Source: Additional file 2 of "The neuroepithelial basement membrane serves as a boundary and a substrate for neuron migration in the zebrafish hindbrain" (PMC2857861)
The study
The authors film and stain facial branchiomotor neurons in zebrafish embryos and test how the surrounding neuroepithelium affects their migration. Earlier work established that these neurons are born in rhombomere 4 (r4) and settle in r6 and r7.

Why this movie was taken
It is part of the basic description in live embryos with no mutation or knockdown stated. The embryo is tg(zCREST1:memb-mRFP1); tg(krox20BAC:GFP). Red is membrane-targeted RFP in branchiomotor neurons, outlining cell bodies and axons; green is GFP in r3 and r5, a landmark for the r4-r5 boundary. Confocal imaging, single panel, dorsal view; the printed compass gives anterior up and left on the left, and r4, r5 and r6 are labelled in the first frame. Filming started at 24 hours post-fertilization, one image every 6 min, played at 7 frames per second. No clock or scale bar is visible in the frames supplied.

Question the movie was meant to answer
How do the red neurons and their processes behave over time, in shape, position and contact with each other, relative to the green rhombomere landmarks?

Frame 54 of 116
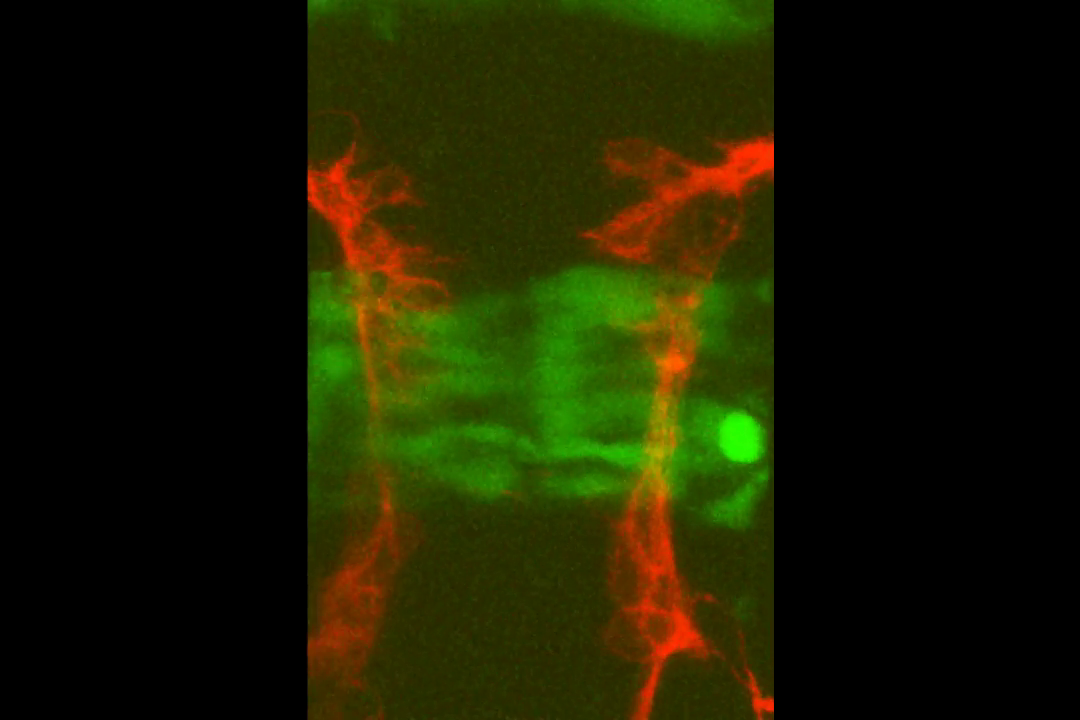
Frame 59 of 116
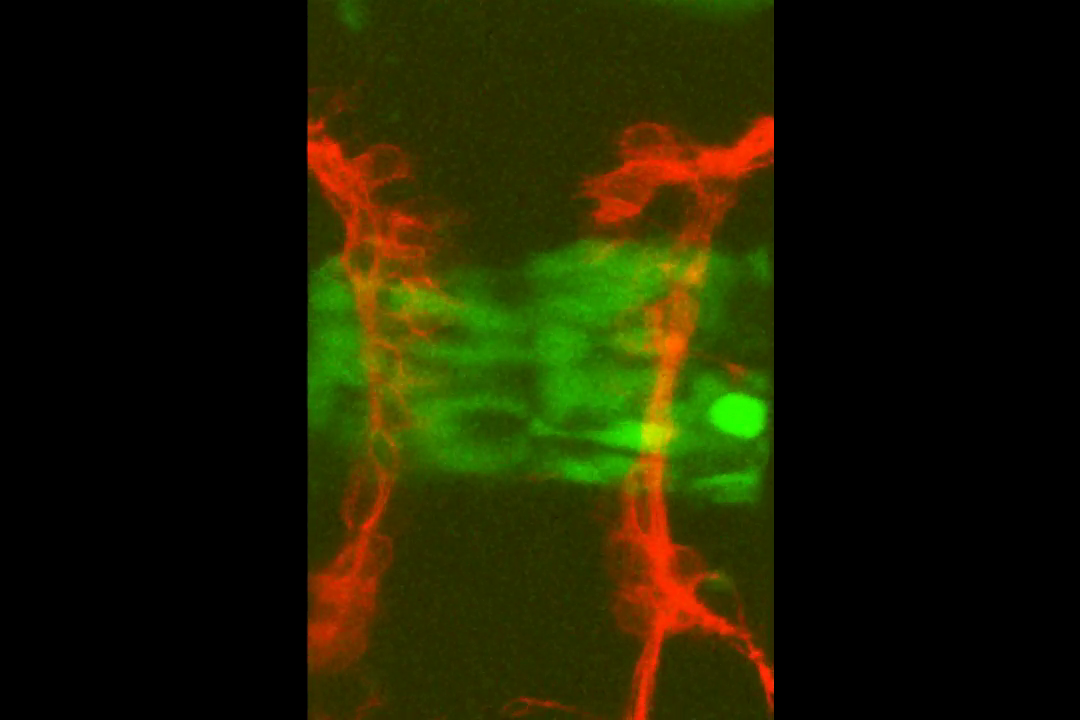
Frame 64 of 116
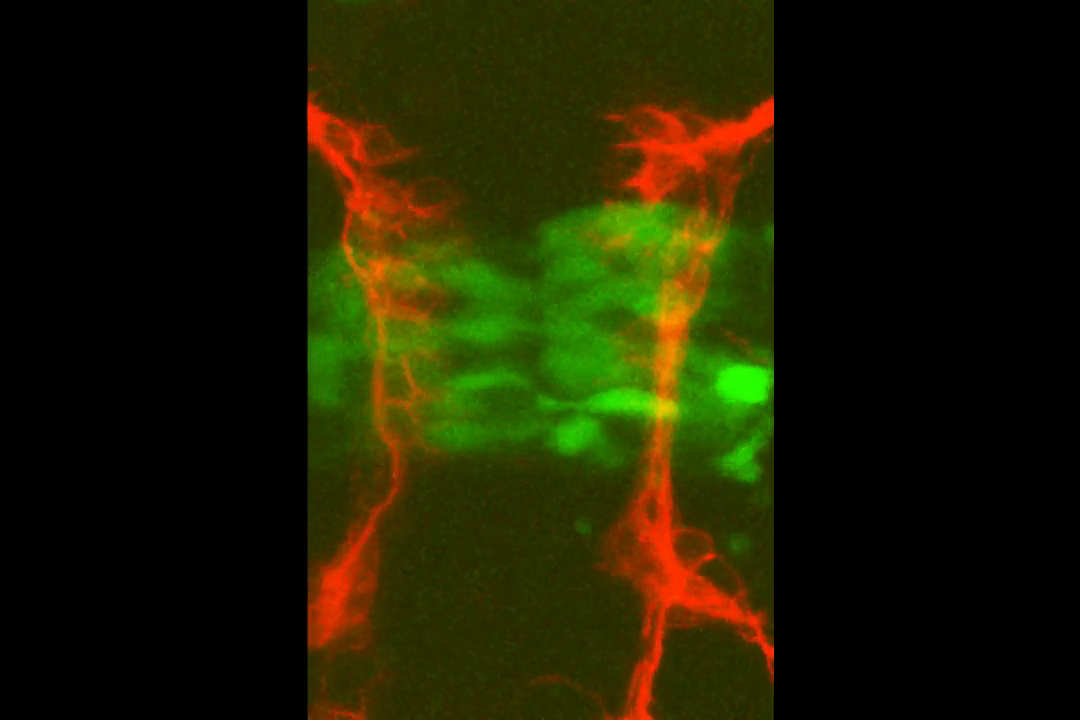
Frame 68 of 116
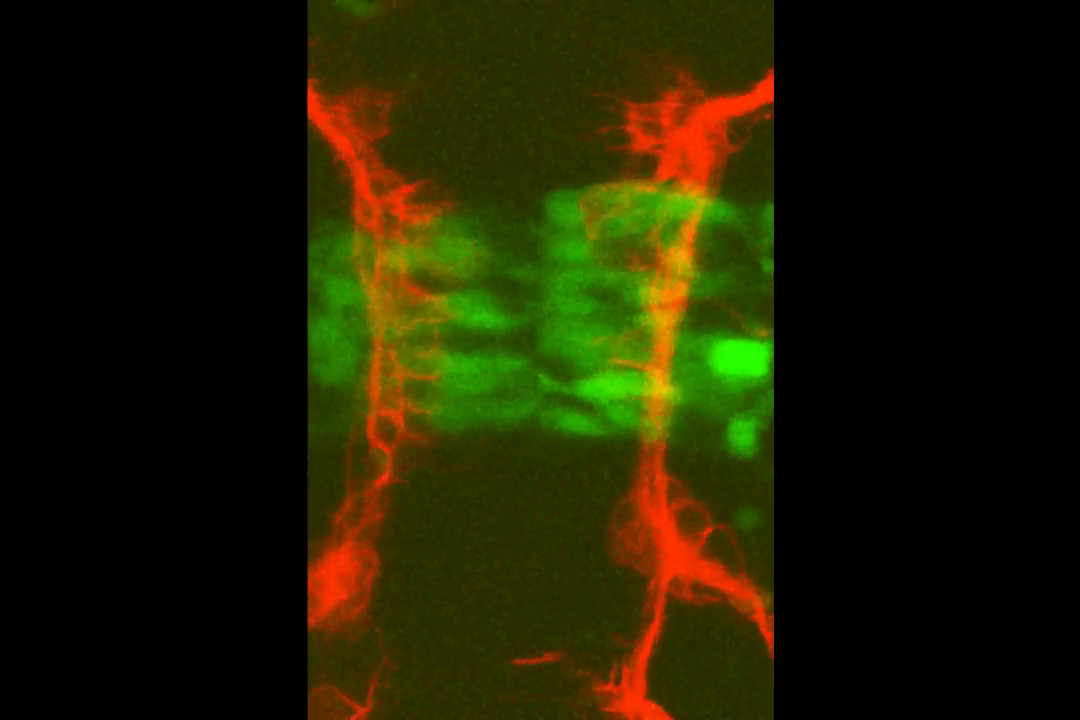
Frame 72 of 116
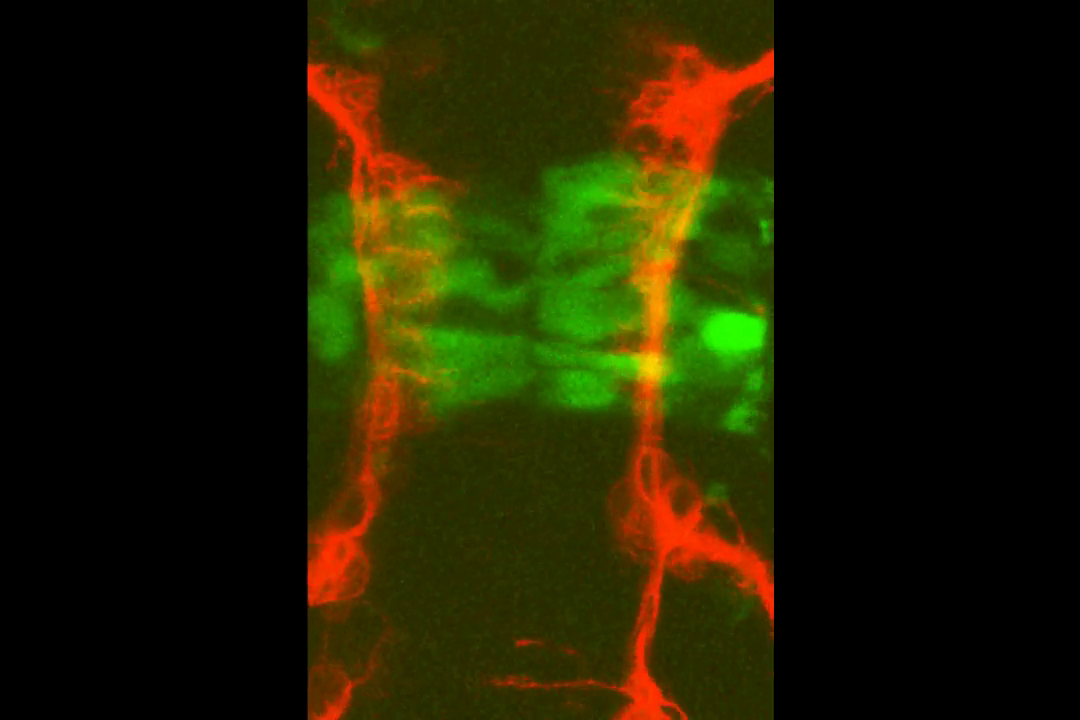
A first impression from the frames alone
A thin medial neurite stays at the r5-r6 border for hours. Seen: faint membrane lies along the posterior GFP edge near the midline in frames 53-63. A fine process recurs there in frames 76-86, clearly joins the right tract in frames 93-99, branches near the midline, and is still present on the right at frame 116. A left-side process runs toward it around frame 108. Its position follows the border while the field drifts, unlike the r4 and anterior r5 protrusions that turn over within 6-12 minutes. The notes treated it as separate episodes. Established: rhombomere boundaries differ from rhombomere centres in cells and matrix and can carry axons. Inference: the boundary may stabilise a medial neurite (a dendrite, or an axon approaching the midline) that elsewhere would retract. Continuity is not proven, because the process is often faint or out of focus.

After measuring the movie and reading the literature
Motor neuron processes repeatedly bridge the hindbrain midline
In one filmed zebrafish embryo, thin processes from motor neuron columns on both sides repeatedly extend along the border of hindbrain segments 5 and 6, and in 5 of 43 late frames the signal spans the midline; it is not one neurite held for the whole period.

Facial branchiomotor neurons migrate as two columns beside the hindbrain midline. The first reader proposed that one medial neurite is held for hours at the r5-r6 border, perhaps stabilised by it.

First, what failed or could not be tested. One continuous neurite from frame 53 to 116 is not there: a rootless segment in frames 54-63 fades, and the field jumps at 73/74. Stabilisation by the boundary cannot be tested without boundary labels, disruption or traced somata. No other movie opened can repeat the finding, and nothing similar is visible at r5/r6 in the 48 hpf figures.

What is seen: thin transverse processes lie within 20 px behind the GFP edge in 15 of 21 frames of 74-94 and 22 of 22 of 95-116. They come from both sides. A left process holds for 15 frames (80-94) while its tip retreats; a right one holds for 27 frames (90-116, one missed frame allowed, still present at the end) and forks. In 5 of 43 frames (81-83, 113, 116) signal spans the gap almost without break, against 0 of 86 control strips. Projection could mimic contact.

Is the border special? The evidence is mixed. For: placement is sharp, with the strip just behind filled in only 7 of 43 frames, and the right border process outlasts a mid-r6 process (27 against 14 frames). Against: the left border process does not (15 against 14), a posterior r5 process lasts 18 but lies close to the border, lines 236-256 px further back last 25, and the r4-r5 border is filled in 2 of 43. With so few processes I cannot decide.

The best account is exploratory midline-crossing dendrites or efferent/commissural branches using a few transverse paths. Identity and cause are inferred. Source Fig 1A supports the kind of structure: a faint strand joins r4-derived clusters across the midline near anterior r7, unremarked in the legend. Fig 7C shows a commissure passing beneath these neurons, which could be the path.

The passages read in the source paper do not mention such processes. Commissural axons beside zebrafish segment borders are known (PMC3080914), and facial-related efferents cross the floor plate in other vertebrates (PMC5401870). What is left as new is the filmed two-sided extension and retraction on the r5/r6 line in one embryo.

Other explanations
1. Boundary-specific stabilisation (first reader). About 18%, overlapping rival 2. For: sharp placement (31/43 at the border bin; 22-70 px behind only 7/43), and the right border process outlasts the mid-r6 one, 27 versus 14 frames. Against: the left border process (15) lasts no longer than mid-r6 (14) or posterior r5 (18); 25 frames at 236-256 px behind; r4/r5 border 2/43. The posterior-r5 process is only 8-42 px from the edge, so it is a weak inside control; the clean inside control is a single mid-r6 process. The needed tests (boundary-cell label, boundary disruption, traced somata) cannot be run here.

2. Processes follow existing commissural bundles beside segment borders. About 25%, compatible with the best explanation. For: PMC3080914, Fig 7C. Against: no commissure label in this movie.

3. Cell edges, debris or projection artefact. About 5% for frames 75-116 (roots, forks, moving tips); cannot be excluded for frames 54-63.

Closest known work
PMC3080914 (opened), the nearest: zebrafish zn-5 commissural axons lie next to segment borders and are largely lost in kto/med12 mutants lacking boundary cells. Same: transverse processes by rhombomere borders. Differs: other neurons, fixed tissue. Left as new: filmed extension, retraction and two-sided reuse of the r5/r6 line by zCREST1-positive processes, in one embryo.

PMC5401870 (opened): inner-ear efferents, related to facial motor neurons, become bilateral by axon branching or floor-plate migration in several vertebrates. Differs: review, no such path filmed.

PMC4798406 (opened): FBMN filopodia, mean 224.5 s and 3.6 um; short soma filopodia, not these.

PMC5055392, PMC8265374 (opened by keyword): no midline-crossing processes in the passages found.

PMC2857861 (source, opened): see above.

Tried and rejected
The border kymograph was too insensitive for faint pieces and was replaced by ridge components. A check mis-scored visibility in far posterior bins; a check uses only fully visible bins. Ridges in frames 7-52 include soma edges and noise and are not used. My earlier statement that equal lifetime inside rhombomeres was largely shown is withdrawn: at equal threshold it holds for the left border process but not the right one, and mid-r6 is 14 frames, not 18 at the looser threshold. The r4/r5 control used only the strict midline zone and was not repeated in a check. Whether the posterior lines mark r6/r7 is open: they lie 0.8-1.0 r5 lengths behind, but that border is unmarked and r6 is drawn longer than r5 in Fig 1A.

